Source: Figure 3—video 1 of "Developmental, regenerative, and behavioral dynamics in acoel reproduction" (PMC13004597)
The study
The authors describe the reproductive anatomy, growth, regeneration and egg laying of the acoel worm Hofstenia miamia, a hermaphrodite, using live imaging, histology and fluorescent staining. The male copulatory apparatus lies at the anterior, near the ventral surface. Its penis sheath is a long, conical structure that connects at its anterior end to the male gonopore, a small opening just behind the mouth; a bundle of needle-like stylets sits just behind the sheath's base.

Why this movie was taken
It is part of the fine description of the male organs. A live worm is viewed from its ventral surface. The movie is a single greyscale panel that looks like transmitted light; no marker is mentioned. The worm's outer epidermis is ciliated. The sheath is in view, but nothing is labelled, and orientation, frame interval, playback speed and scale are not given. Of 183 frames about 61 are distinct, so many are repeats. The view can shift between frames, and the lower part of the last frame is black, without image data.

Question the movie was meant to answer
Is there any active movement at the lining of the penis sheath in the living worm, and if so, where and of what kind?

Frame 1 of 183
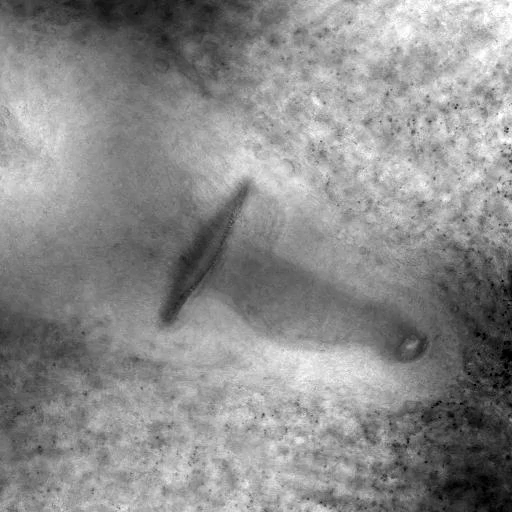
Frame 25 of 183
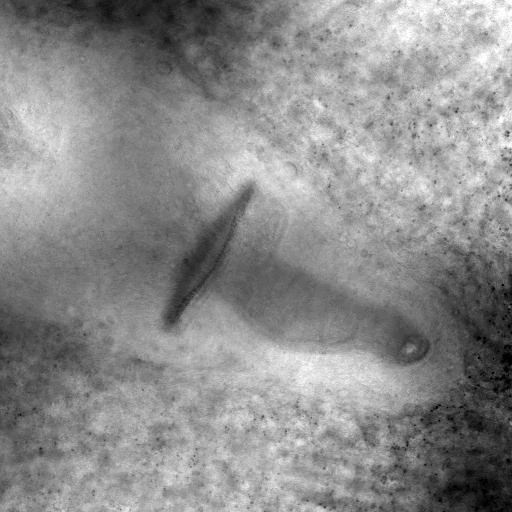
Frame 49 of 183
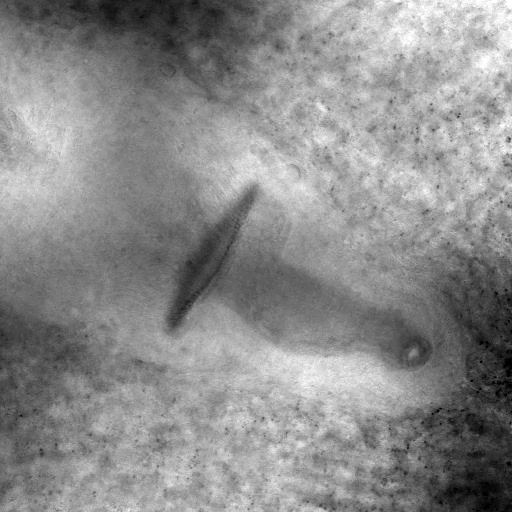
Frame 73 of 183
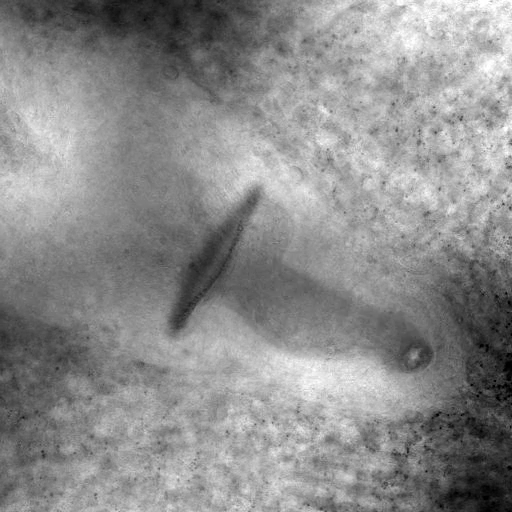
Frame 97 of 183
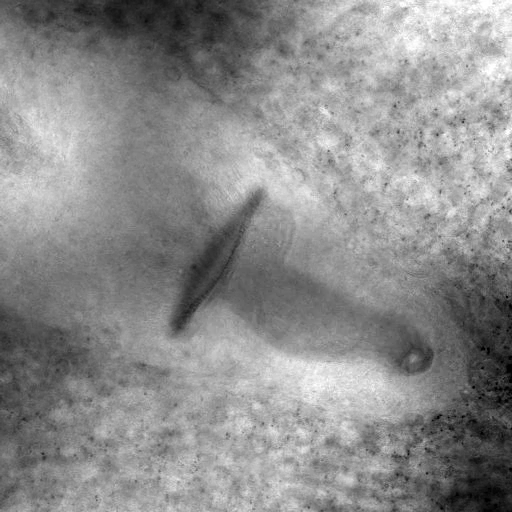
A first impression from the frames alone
The contents of the ring move vigorously without the opening dilating. Seen: the light centre changes between a slanted streak, a cross-like or lobed patch (about 31 and 42), a compact spot (57, 67), a broken or angular form (88, 119, 155) and an oval (160-169), while the dark rim keeps roughly the same diameter. Inference: a small lumen with cilia or stirred mucus inside fits better than a sphincter, which should move the rim. The ring is the most active site, so it may be a specialised ciliated junction or pore rather than just the end of the tube.

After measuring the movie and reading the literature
Cilia flicker inside the penis sheath's tip
In one live acoel worm, the inside of the small ring at the narrow end of the penis sheath flickers from frame to frame while its outline changes only slowly, as expected from looking down a tube lined with the beating cilia that the authors already report.

What cannot be tested comes first. This is one ring in one movie, with no frame interval, scale, focus sweep, flow tracer or stain of the same region. Whether cilia or cilia-stirred mucus cause the flicker, and whether the ring is a special junction, cannot be decided from these pixels alone.

The movement itself is real. Of 183 frames, 61 are distinct and 60 usable. With the sheath tip held still, the light core changes by 8.6 grey levels between successive frames, the dark wall by 6.9, and tissue just outside by 2.7. The core exceeds every control region in 59 of 59 frame pairs; the wall exceeds the sheath's lower edge in 50 of 59 and the other controls in 59 of 59. After allowing each pair its best shift, 7.5 and 6.3 remain against 2.5. A harsher test is less kind to the core: worst-case simulated jitter reaches 8.3 there, and only 35 of 59 pairs exceed it, whereas the wall exceeds its own worst case in 59 of 59.

Two parts of the first description need correcting. The activity is not confined to the light centre but fills the ring, wall included. And the rim is not strictly constant: it widens by about 5% over the movie while the light area also grows (raw correlation 0.69). Without the slow trend the correlation is 0.18 (p=0.18), or 0.10 with a wall-relative area. Slow relaxation, focus or illumination change may be superimposed, but I find no sign that rim movement drives the flicker.

The likeliest reading is ordinary ciliary beating seen nearly end-on, where the sheath narrows and turns towards the gonopore. The sheath edge moves too, at 5.8, so the ring is the strongest part of a wider pattern. In video 2 the gonopore, with visible radial tufts, shows interior motion above its surround in 74 of 74 pairs. That is a related structure, not a repeat of the ring, and the end-on geometry is my inference.

The source paper already uses this movie to state that beating cilia line the sheath, and says that the gonopore is ciliated as well. Its images show the sheath narrowing towards the gonopore. It does not single out the ring. Mapping ciliated lumens by intensity fluctuation is also known from the mouse oviduct. What is left as new is a small measurement: this ring is the most active part of this sheath. Line of sight and contrast may account for that, so a specialised junction remains unlikely and untested.

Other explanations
1) Sphincter or wall contraction: the slow 5% rim growth and raw correlation with light area (0.69) speak for a small slow component; no significant frame-by-frame coupling after detrending (0.18, 0.10) speaks against it as the cause of flicker. About 0.04. 2) Drift, registration error or compression: can contribute in the core (35 of 59 pairs above worst-case jitter) but not explain the wall (59 of 59) or what remains after the best shift. About 0.03. 3) Overlying epidermal cilia or bulk motion: surface just outside changes 2.7, lower than core and wall in 59 of 59. About 0.04. If the ring is itself the gonopore mouth, the cause is still cilia. 4) Stirred mucus or sperm alone: not separable here. About 0.04. 5) Fixed fold or lens under changing focus: may explain the slow trend, but not a pattern that is nearly new in each frame; no focus sweep exists to exclude it. The ring's excess over the sheath edge may be purely geometric (more cilia in the line of sight, higher contrast).

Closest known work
PMC13004597 (source, opened in passages): nearest; same movie, reports beating sheath cilia, and gonopore cilia in video 2. Left as new: only the measurement that the narrow-end ring changes most and that its rim changes slowly. PMC4538602 (opened in passages): maps cilia location and beat frequency in the mouse oviduct in vivo from temporal intensity fluctuation. Same principle (intensity variation marks ciliated lumen); differs in animal, method (OCT at 100 Hz) and in having a beat frequency. Older hofsteniid papers cited by the source (Bock 1923, Correa 1960, Steinbock 1966, Beltagi and Mandura 1991, Hooge 2007) were not opened; the source says they report cilia in sheath and gonopore. Eight searches returned no other live record of cilia in an acoel sheath.

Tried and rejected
Circle fit to the half-visible rim was unstable (SD 1.0 px, rho with area -0.01) and was replaced by an annulus fit. Mean rim radius in a check also correlated with light area (raw rho 0.59) and time (0.73), which led to the detrending. Fixed-threshold light area was affected by rising brightness, so a wall-relative area was added. An angular kymograph showed no preferred rotation; uninformative, since the beat may be aliased and no positive control was made. Video 2 was first limited to 24 frames because later registration jumps; a check uses all.

